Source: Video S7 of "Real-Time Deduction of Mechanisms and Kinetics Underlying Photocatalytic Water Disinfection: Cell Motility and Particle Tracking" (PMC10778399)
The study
The authors use microscopy and particle tracking to follow Escherichia coli in water during photocatalysis, in which TiO2 nanowires coated on the dish floor are activated by UV-A light, and compare cell movement with viability measured by plating.

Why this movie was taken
It is the "before" recording of the negative control, which has neither nanowires nor UV-A; a companion movie shows the "after" state (treatments lasted 60 min). Wild-type strain AW405 (K-12 derivative), washed and suspended in deionized water, at room temperature. Single-panel, label-free phase microscopy, 10× phase objective, CCD camera; no fluorescent marker. In the paper's tracking, cells averaging below 6 µm/s were not counted as motile. 150 frames; frame rate and real duration are not stated. Scale bar 10 µm.

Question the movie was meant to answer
How do the cells move, and what share of them are swimming, at the start of the control with no light and no catalyst?

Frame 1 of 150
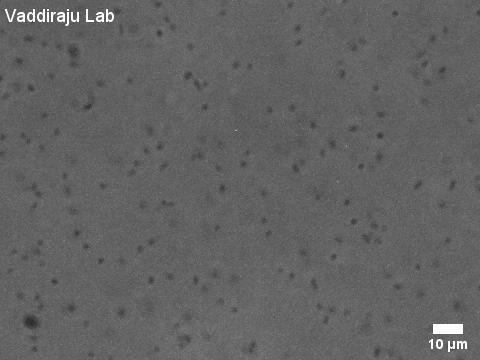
Each small dark speck is an *E. coli* AW405 cell suspended in water, a rod about 2 µm long whose dense cytoplasm gives phase contrast without any label. In this strain, several flagella, too thin to see here, are turned by motors in the envelope that run on protons flowing inward down the proton motive force. Other work shows that counterclockwise rotation bundles the filaments and drives a run at roughly 20 µm/s, while clockwise switching, triggered by phosphorylated CheY, loosens the bundle and the cell tumbles. Washed into deionized water, the cells have no added nutrients and probably power their motors from internal reserves. Swimming therefore reports on membrane energy and an intact envelope, which the photocatalyst is expected to damage. This control, without nanowires or UV-A, sets the starting share of swimmers.

At the start the population is dense and mostly dispersed, with well over a hundred cells in view. Sharp cells lie among blurred ones, so they occupy different depths rather than one surface layer. Some sit in close pairs, which could be dividing cells, neighbours or overlap in depth. The two larger dark bodies, at lower left and upper left, are probably dirt in the optics and not part of the sample, since the study's other recordings show them in nearly the same places. One still cannot separate swimmers from cells that only diffuse; that needs displacement in later frames.

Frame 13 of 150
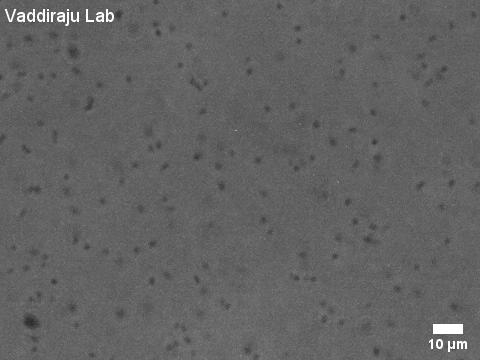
A minority of the cells, about a quarter, are now travelling along persistent paths while most only jiggle, so the population is mixed in how it moves. Of about 150 cells that can be followed, 39 advance by more than 0.2 µm per frame, typically 4 µm in all, while 87 shift less than 1 µm. Among three near neighbours in the upper middle, one cell pulls steadily away from the others, covering about 4 µm, and another closes on a nearby cell by a similar distance. Steps that keep adding up in one direction suggest flagellar propulsion, because diffusion would make a cell reverse often. The movers head in all directions and their headings nearly cancel, while most neighbours stay put, which argues against bulk flow or stage drift. The rest shift only a little, as expected for Brownian motion, though some may be stuck, tumbling or swimming slowly.

One close pair turns and opens a gap of 2–3 µm. These are probably independent neighbours, although freshly divided sisters remain possible. Without a frame rate, no path can be tested against the 6 µm/s cutoff, and the swimming share stays provisional.

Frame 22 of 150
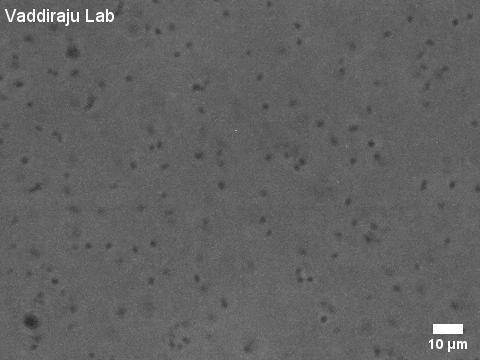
The motile minority keeps going, with paths that hold direction across all nine frames, which supports flagellar thrust over diffusion. In the upper part of the field one cell heads steadily up and another down and sideways, each covering about 4 µm, while a third moves a similar distance down near the left edge. Its rod looks shorter as it goes, probably because it is tipping in depth. These movers advance about 0.4 µm per frame, so they would pass the 6 µm/s cutoff only if recording ran at roughly 15 frames per second or more.

One cell at upper left closes steadily on a nearly still neighbour, narrowing the gap from about 4 to 2 µm; a chance pass seems likelier than attraction. A doublet at mid-left rotates as one unit without travelling, which suggests joined or dividing cells turned by Brownian motion, though weak flagellar torque is possible. Most cells still only jiggle.

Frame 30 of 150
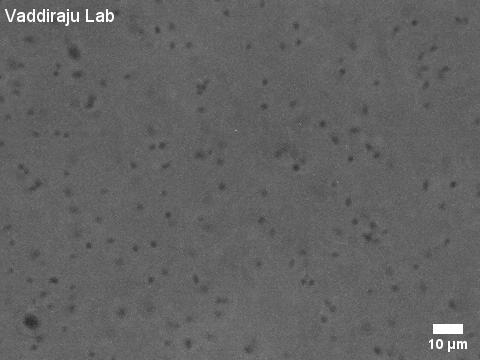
A swimmer leaves a loose trio in the lower middle of the field, consistent with flagellar thrust carrying one cell off while its neighbours merely diffuse. It draws away in one consistent direction, covering about 4 µm in eight frames, much the pace of the earlier movers, while the other two stay within about 2 µm of their starting positions. If attached, the cells would have moved together, so this trio was probably a chance grouping.

Cells also move in depth. A blurred cell to the left of the trio glides about 2.5 µm sideways and sharpens, so it is probably crossing the focal plane obliquely. Near mid-field, the partner of a close pair fades but keeps its lateral position, likely leaving focus. A count of sharp, laterally moving cells could therefore miss swimmers.

Below the trio, a compact upright body becomes two side-by-side spots, which could be a turning doublet or overlapping cells separating; division would be far too slow for so few frames. Most cells still only jiggle.

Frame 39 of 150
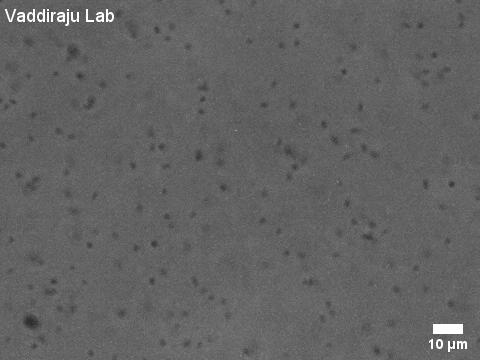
Individual swimmers continue to move under their own power through a mostly diffusing population. In the lower middle, one cell holds a straight up-left course for about 4 µm and sharpens, so it is probably also rising or sinking into focus. Nearby, a cell leaves its close partner leftward, widening the gap from about 2 to 4 µm, while another just below moves right by about 3 µm. Opposite courses so close together argue against even a local current.

Near mid-field, one dark body resolves into two cells: one stays while the other moves off steadily by about 4 µm. They had probably overlapped in depth; division is far slower.

None of these paths shows a clear tumble. In other work runs average roughly a second, so the interval may simply be shorter than a run. Another cell fades from focus as a different one emerges, so the visible set of swimmers keeps turning over. The motile share still looks like a minority.

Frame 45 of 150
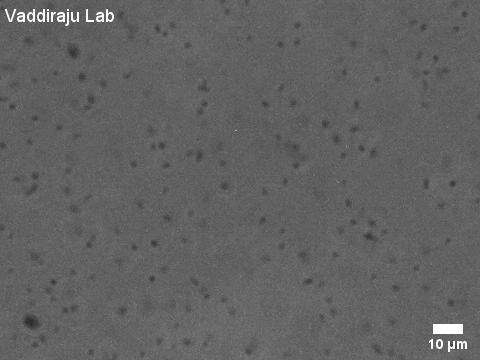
About a quarter of the cells are still swimming, each on its own heading, while Brownian motion moves most of the rest by less than 1 µm. In the lower middle, the swimmer already climbing up-left advances about 3 µm more in steps of about 0.5 µm per frame without reversing, while the cell above it edges right by about 1 µm. Near the upper-right edge, two close cells separate from about 2.5 to 5.5 µm, each moving the opposite way. Another cell appears about 3 µm left of a dark mid-field cell, probably leaving an overlap.

Depth movement continues: a dark cell in the mid-field cluster blurs over several frames, likely leaving focus.

The jiggle offers a rough clock. Cells that never swim scatter only about 0.5 µm in six frames, so advances of 2–3 µm are not diffusive excursions. The freest tenth spread at about 0.014 µm² per frame; assuming a diffusion coefficient near 0.4 µm²/s for such rods, that implies roughly 30 frames per second. Movers at 0.3–0.5 µm per frame would then travel at roughly 9–15 µm/s, above the cutoff. If nearby glass slows even these cells, the true frame rate and speeds are lower.

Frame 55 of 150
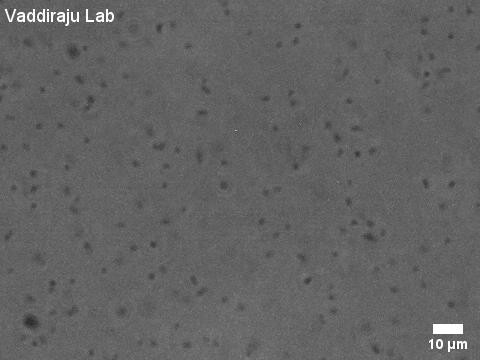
About a quarter of the cells keep up directed motion by flagellar swimming, while Brownian motion carries most of the others. In the centre of the field, one cell advances about 4 µm down-left in even steps of roughly 0.4 µm per frame, closing on a nearly still neighbour from about 8 to 4 µm. Below it, the up-left swimmer continues by a similar distance, while the cell just above that one drifts up-right by about 2 µm. Different headings within so small an area rule out a shared current.

This regularity over ten frames fits thrust: diffusion would give uneven steps and frequent reversals, and neighbours that are not swimming scatter only about half a micrometre. On the rough clock the two cells move near 12 µm/s, within the range of ordinary runs, though oblique paths are shortened in projection.

In the lower middle, an elongated body swings from down-right to up-right with little travel, either a rotating rod or two cells overlapping. No tumble is clear.

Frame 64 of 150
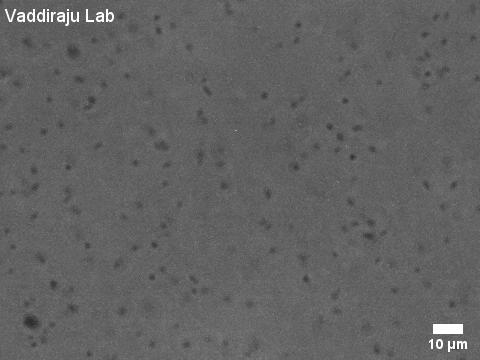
Two central cells are still swimming under their own power, and thrust is now the best explanation for them. The one approaching a still neighbour keeps its down-left heading and narrows the gap from about 4 µm until the two overlap. The one climbing up-left covers nearly another 4 µm, again about 0.4 µm per frame, and comes within about 2.5 µm of its own nearly fixed neighbour.

Each has kept its course for roughly 19 frames and 7–8 µm, while cells that only jiggle scatter by about 0.7 µm over as many frames. On the rough clock this lasts about 0.6 s without a clear tumble, which is shorter than the mean run of about 0.9 s reported for *E. coli* in buffer [PMC4938119] and so needs no special motor state.

In the lower middle, the elongated body that swung earlier separates into two cells about 3.5 µm apart, so it was probably an overlap rather than one rotating rod. Most cells still only jiggle.

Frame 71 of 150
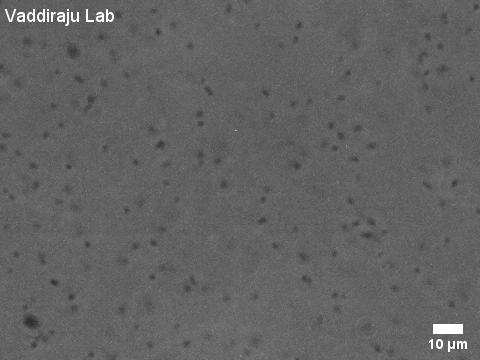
The swimmer that met a still neighbour near the centre probably passed it without adhering or changing course. Their shared body has opened into two cells about 3.5 µm apart, one on the down-left side where the swimmer was heading. That fits continued thrust on a path at a different depth, although the cells cannot be told apart while they overlap. Just below, the climbing swimmer has now merged in projection with its own neighbour into one dark body; by the same reasoning, this is more likely a crossing than attachment.

At left, one cell moves steadily rightward and another upward, each by about 2–2.5 µm in seven frames. These are probably swimmers too, since cells that only jiggle scatter about half a micrometre in that time. Near the lower left, a blurred cell sharpens as it shifts about 2 µm downward, while another farther right fades, so cells still exchange through the focal plane. Most others only jiggle, and the apparent motile share remains a minority of about a quarter.

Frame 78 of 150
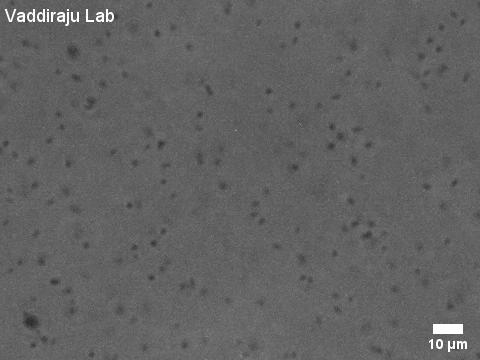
Both central swimmers have now passed their still neighbours and kept going, which confirms that those meetings were crossings in projection and not adhesion. The climbing cell reappears up-left of its neighbour, opening a gap of about 3 µm, while the other moves about 3 µm farther down-left, leaving its neighbour more than 5 µm behind. Each has kept its heading for at least 33 frames, over which the climber has covered roughly 14 µm and the other about 12 µm. Cells that only jiggle scatter about 1 µm in the same time, so thrust is hard to avoid. Neither shows a clear tumble, which on the rough clock means about a second, an ordinary length for one run.

At left, one cell moves down and slightly right by about 3 µm toward a slower neighbour, and another goes right by nearly as much; both advance steadily, so they are probably slow swimmers. Right of them, a faint cell slides out from beside a dark one. Most cells still only jiggle.

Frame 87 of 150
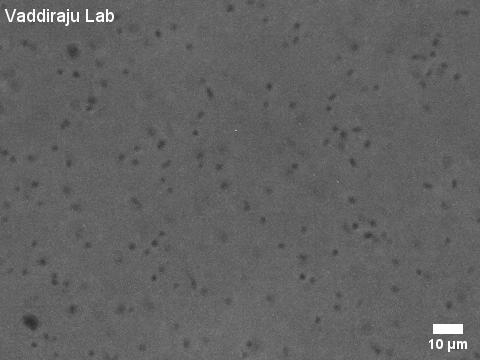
The two central swimmers keep their thrust and now converge on each other, one from above and one from below, until they overlap in a single elongated body. Each has advanced about 3 µm, the climber up-left and the other down-left, leaving their nearly still neighbours about 7 and 8 µm behind. Neither shows a clear tumble, though their identities are blurred by the overlap, which is probably another crossing in depth.

Other cells show similarly steady travel: at left one slides about 3 µm right and down, and near the upper-right cluster another moves about 3 µm left. These are probably slow swimmers. The cell heading toward its slower neighbour at left now overlaps it.

Near the lower left, a dark elongated body turns from horizontal to upright with little travel, passing through a compact shape and then showing two lobes. That fits a joined or dividing pair rotating by Brownian motion and partly tipping in depth, although two overlapping cells remain possible. Most cells still only jiggle.

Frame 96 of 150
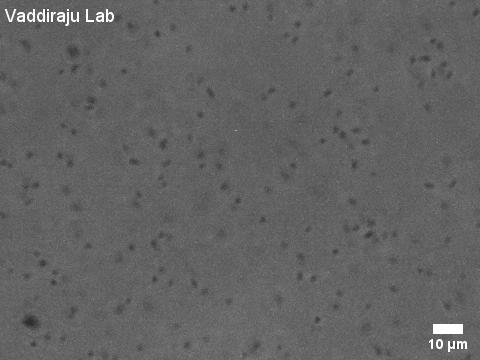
The two central swimmers have come apart again, so their meeting was probably another crossing of thrust-driven paths at different depths. One now lies about 3 µm down-left of the other, as expected if the climber carried on up-left and its partner down-left, although the overlap hides which is which.

At left, three more cells keep a steady course, probably slow swimmers. One emerges from the pair that overlapped in the last note and leaves down-right by about 4 µm, while its partner barely shifts. Below it, a cell heading down-right closes on a nearly still neighbour from about 6.5 to 4.5 µm, and farther right another covers nearly 4 µm until it touches a third. A local drift could explain that shared heading, but their neighbours stay put and a fainter cell nearby travels about 4 µm left, so propulsion fits better. Covering roughly 0.3–0.5 µm per frame, they match the earlier movers, which would pass 6 µm/s at 20 frames per second or more. Most cells only jiggle.

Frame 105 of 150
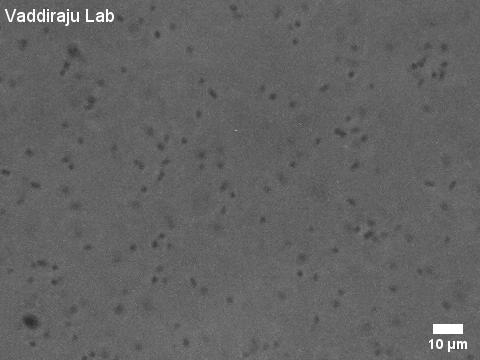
The two central swimmers are still propelling themselves, and their parting resolves the doubt left by the overlap: one continues up-left by about 2.5 µm and the other down and left by nearly 4 µm, opening their gap from about 2.5 to 6 µm. If these are the pair followed since frame 45, as their unbroken headings suggest, neither has clearly tumbled in 60 frames. On the rough clock that is about 2 s, somewhat long beside the reported average of one tumble about every 1.7 s for this strain in motility medium [PMC4659942], but unremarkable for just two cells, so it does not by itself show motors biased counterclockwise. The down-left swimmer bends gradually toward the left, as a run can without any tumble.

At left, the cell that escaped its partner adds another 4 µm down-right, widening the gap to about 7.5 µm. The mover that touched a third cell merges with it into a compact body, which then lengthens down-right, consistent with another crossing. Below, a cell leaves a blurred neighbour up-right by about 3 µm, perhaps another slow swimmer. Most cells still only jiggle.

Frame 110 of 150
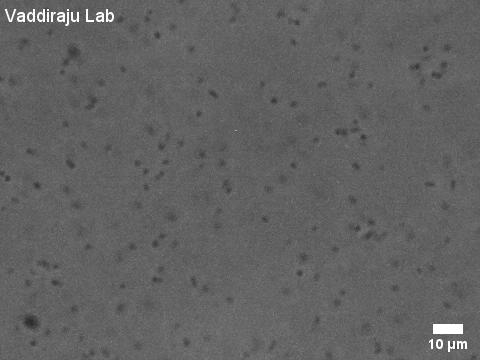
The slow swimmers keep their headings, and another overlap resolves as a crossing. At left, the compact body that had begun to lengthen is now two cells: one hardly moves, while the other works steadily down-right, widening the gap from about 2 to nearly 4 µm. That is the side the mover was heading for before they merged, which fits continued thrust past a still neighbour.

In the centre, the climber advances another 2 µm up-left and almost touches a blurred cell. Its former crossing partner drifts left by a similar distance and fades, probably swimming out of the focal plane, so its track may soon be lost without the cell having stopped.

At far left, the upper cell of a close pair moves down-right until the two overlap; over five frames, Brownian motion could do this. Most cells still only jiggle, and the apparent motile share remains a minority.

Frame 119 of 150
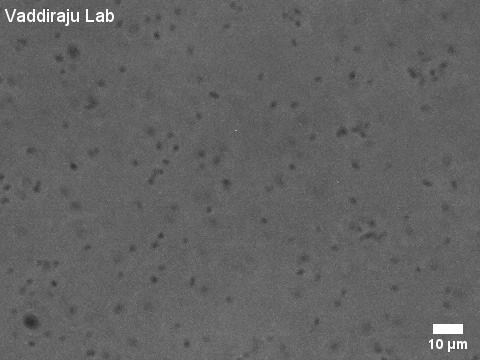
The central swimmers are probably still under thrust, and the last note's fear of losing one now looks unfounded. A cell consistent with the faded crossing partner continues left by about 3 µm and sharpens, so it has probably swum back toward the focal plane. The climber advances about 2 µm up-left and merges in projection with the blurred cell ahead of it.

At left, the mover that passed a still neighbour also keeps going, widening that gap from about 4 to 7 µm as it joins a loose chain, probably by chance. Near the lower left, two small cells both travel about 3 µm down-left. Their shared heading leaves weak local drift possible, though a nearby cell hardly moves.

Several elongated bodies become compact without travelling, as expected if Brownian rotation tips rods end-on or partners overlap in depth. Most cells still only jiggle, so the motile share remains an apparent minority.

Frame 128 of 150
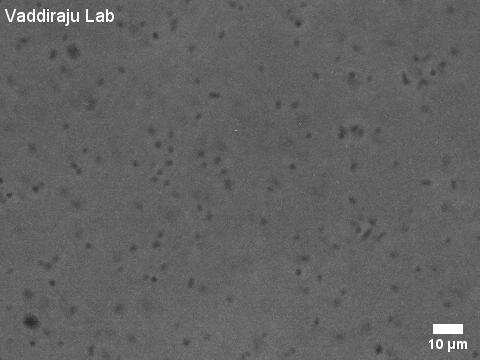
Swimming continues in about a quarter of the cells, while crossings in projection keep separating. In the centre, a cell emerges from the climber's overlap and draws about 3.5 µm upward from the nearly fixed neighbour; its pace and heading match the climber, so this is very probably the climber passing straight on. Its former crossing partner travels about 3 µm left.

In the lower left, a swimmer that had been climbing steadily stops, shifting less than 0.5 µm over the last five frames. That may be a tumble beginning or a brief hold against a surface.

At left, a blurred pair first turns, then opens from about 2.5 to 5.5 µm over the last five frames, its members moving steadily apart in opposite directions. That favours propulsion of at least one cell, and neither local drift nor division at this speed can explain it. In the nearby loose chain, a cell emerges down-right of the others by about 2 µm, probably the earlier mover pushing on through the group. A compact body nearby opens into two lobes about 3 µm apart: overlapping cells separating, or a joined pair tipping back into the focal plane.

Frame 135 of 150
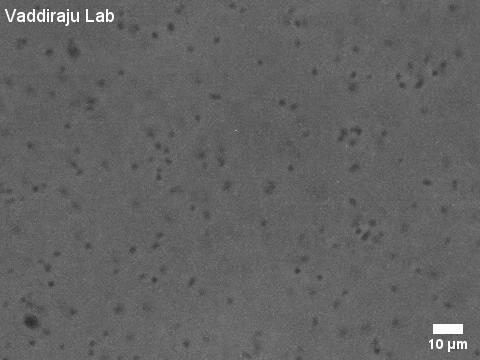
A minority of cells still swim on persistent headings, and the clearest is the central climber drawing away from its still neighbour. It advances about 3.5 µm further upward, at roughly 0.5 µm per frame, until it overlaps the next cell above. Continued thrust fits better than diffusion, which should have lost that heading by now, and past cases suggest another crossing in depth. Lower down, its former crossing partner moves evenly left by about 2.5 µm while a neighbour barely shifts.

In the lower left, the swimmer that had stopped sets off again, now leftward, roughly at right angles to its old upward course. A halt followed by a sharp turn is what a tumble produces, when some motors switch to clockwise and the bundle loosens, though brief contact with the glass could also reorient a cell.

In the left chain, the mover seems to carry on down-right and blur against a faint cell, probably leaving focus, though its identity is no longer secure. In the mid-right cluster, a cell appears just below the others late in the interval, likely changing depth or leaving an overlap. Near the upper right, an elongated body opens into two cells about 3 µm apart, again too fast for division. Most cells only jiggle.

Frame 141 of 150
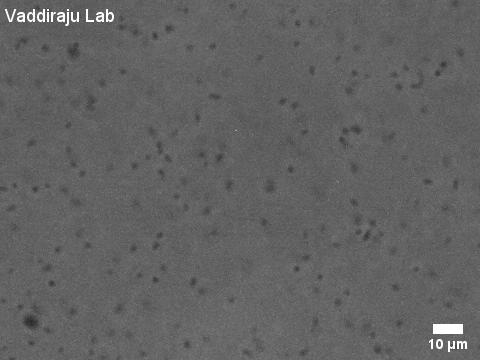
About a quarter of the cells still swim through this short interval while most of the rest barely move. In the left chain, one cell edges steadily left by about 2 µm until it touches its neighbour, while just below, a close pair blends into one tilted body. To the right of the chain, a blurred elongated body gives way to a sharper cell about 2 µm lower and a faint one above, so it was probably two cells overlapping in depth. At the far-left edge, a touching pair opens from about 2 to nearly 4 µm. Cells that only jiggle scatter about 0.5 µm in six frames, so steady shifts of 2 µm are more than chance would give and probably report propulsion. In the lower left, the cell that turned keeps to its new leftward course.

In the centre, the climber still overlaps the next cell above, and the two share one dark body while a faint third cell lies above them; the two cannot be told apart until they separate.

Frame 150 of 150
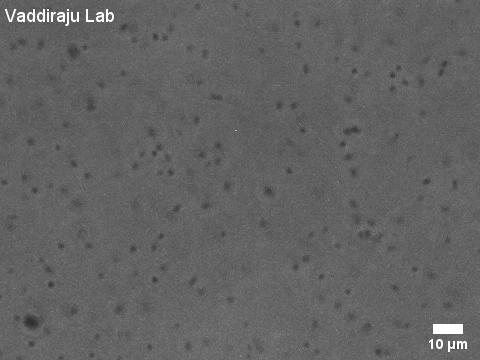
A minority of cells, about one in four or five, still swim as the recording ends, within a population that mostly jiggles. In the left chain, one cell moves steadily left by about 3.5 µm while its neighbour stays put. The cell on the other side edges right by about 2 µm, so no shared current carries them. In the mid-right cluster, a cell slides out below the others by about 4 µm. Left of centre, two elongated bodies each resolve into two cells, roughly 2.5 and 3.5 µm apart, probably overlaps ending. Just below, two cells close from about 4.5 µm to touching, which could be a chance crossing.

In the centre, the shared dark body stretches and splits: one cell stays while a sharper one moves on upward by about 4 µm, ending about 5 µm above it. This is very probably the climber, still under thrust after another crossing.

This control therefore starts with a motile minority whose directed share has stayed near a quarter throughout. How many of these pass the 6 µm/s cutoff still depends on the true frame rate. Jiggling alone does not mark a cell as dead.

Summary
In *E. coli*, protons entering down the proton motive force turn flagellar motors, so swimming requires an energized envelope; without thrust, cells only diffuse or stay attached to a surface. This dense, unlabelled population was mixed from the start: about a quarter of the cells held their headings while most jiggled, and movers heading all ways argued against flow. One swimmer left a loose trio near frame 22, climbed past several still cells and was still going at frame 150; a second crossed its path near frame 87 and continued left. Their merging and reopening with other cells were crossings at different depths. A lower-left swimmer stopped near frames 121–128 and left roughly at right angles, a probable tumble.

About 20 to 30% of the cells whose motion could be classed were swimming at every point sampled, with no overall change, but elapsed time is unknown. Some non-swimmers stayed within about 1 µm throughout, so a few were probably surface-held.

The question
The movie answers this largely. Cells move in two ways: persistent flagellar travel, or Brownian jiggling with some cells nearly fixed. Of 139–180 cells classed at each point sampled, 35–51 (24–29%) travelled persistently, at a median of 0.30 µm per frame and up to about 0.45. These are cells followed for at least 30 frames, so blurred cells and brief visitors are undercounted. Without a frame rate the 6 µm/s cutoff cannot be applied exactly: a typical swimmer passes above about 20 frames per second. At 30 frames per second, the rate the jiggle roughly suggests, about 20% would pass. The recording gives a baseline; it cannot show what happens over the control hour. In the companion recording, presumably the "after" state, the same measure gives about 14%, but twice as many cells are in view, so the fall may reflect more non-moving cells rather than lost swimming.

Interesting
First, a few cells hold position within about 1 µm across all 150 frames, including one near the right edge. They may be attached to glass, which is notable because deionized water should strengthen repulsion between cells and glass. I am fairly confident they are held, less so how. Focusing on the floor, adding salt and comparing fimbriae mutants would test this. Cells slowed by the glass would also make my jiggle-based clock run fast, so true speeds could be lower.

Second, sharp turns were rare among all swimmers: headings 60 frames apart still agreed closely (mean cosine about 0.8), whereas tracked AW405 in motility medium averaged one tumble about every 1.7 s [PMC4659942]. Motors may be biased counterclockwise in deionized water, perhaps through low proton motive force, but the interval may be short and straight paths are easier to follow; confidence is low to moderate. Timed 3D tracking in water and motility buffer, with a tumbling *cheZ* mutant for comparison, would test it.

Third, neighbours differ sharply in movement, perhaps through unequal energy, flagella lost in washing, or attachment. Confidence in the difference is high, in its cause low. Flagellar staining plus a membrane-potential dye on tracked cells would separate these.

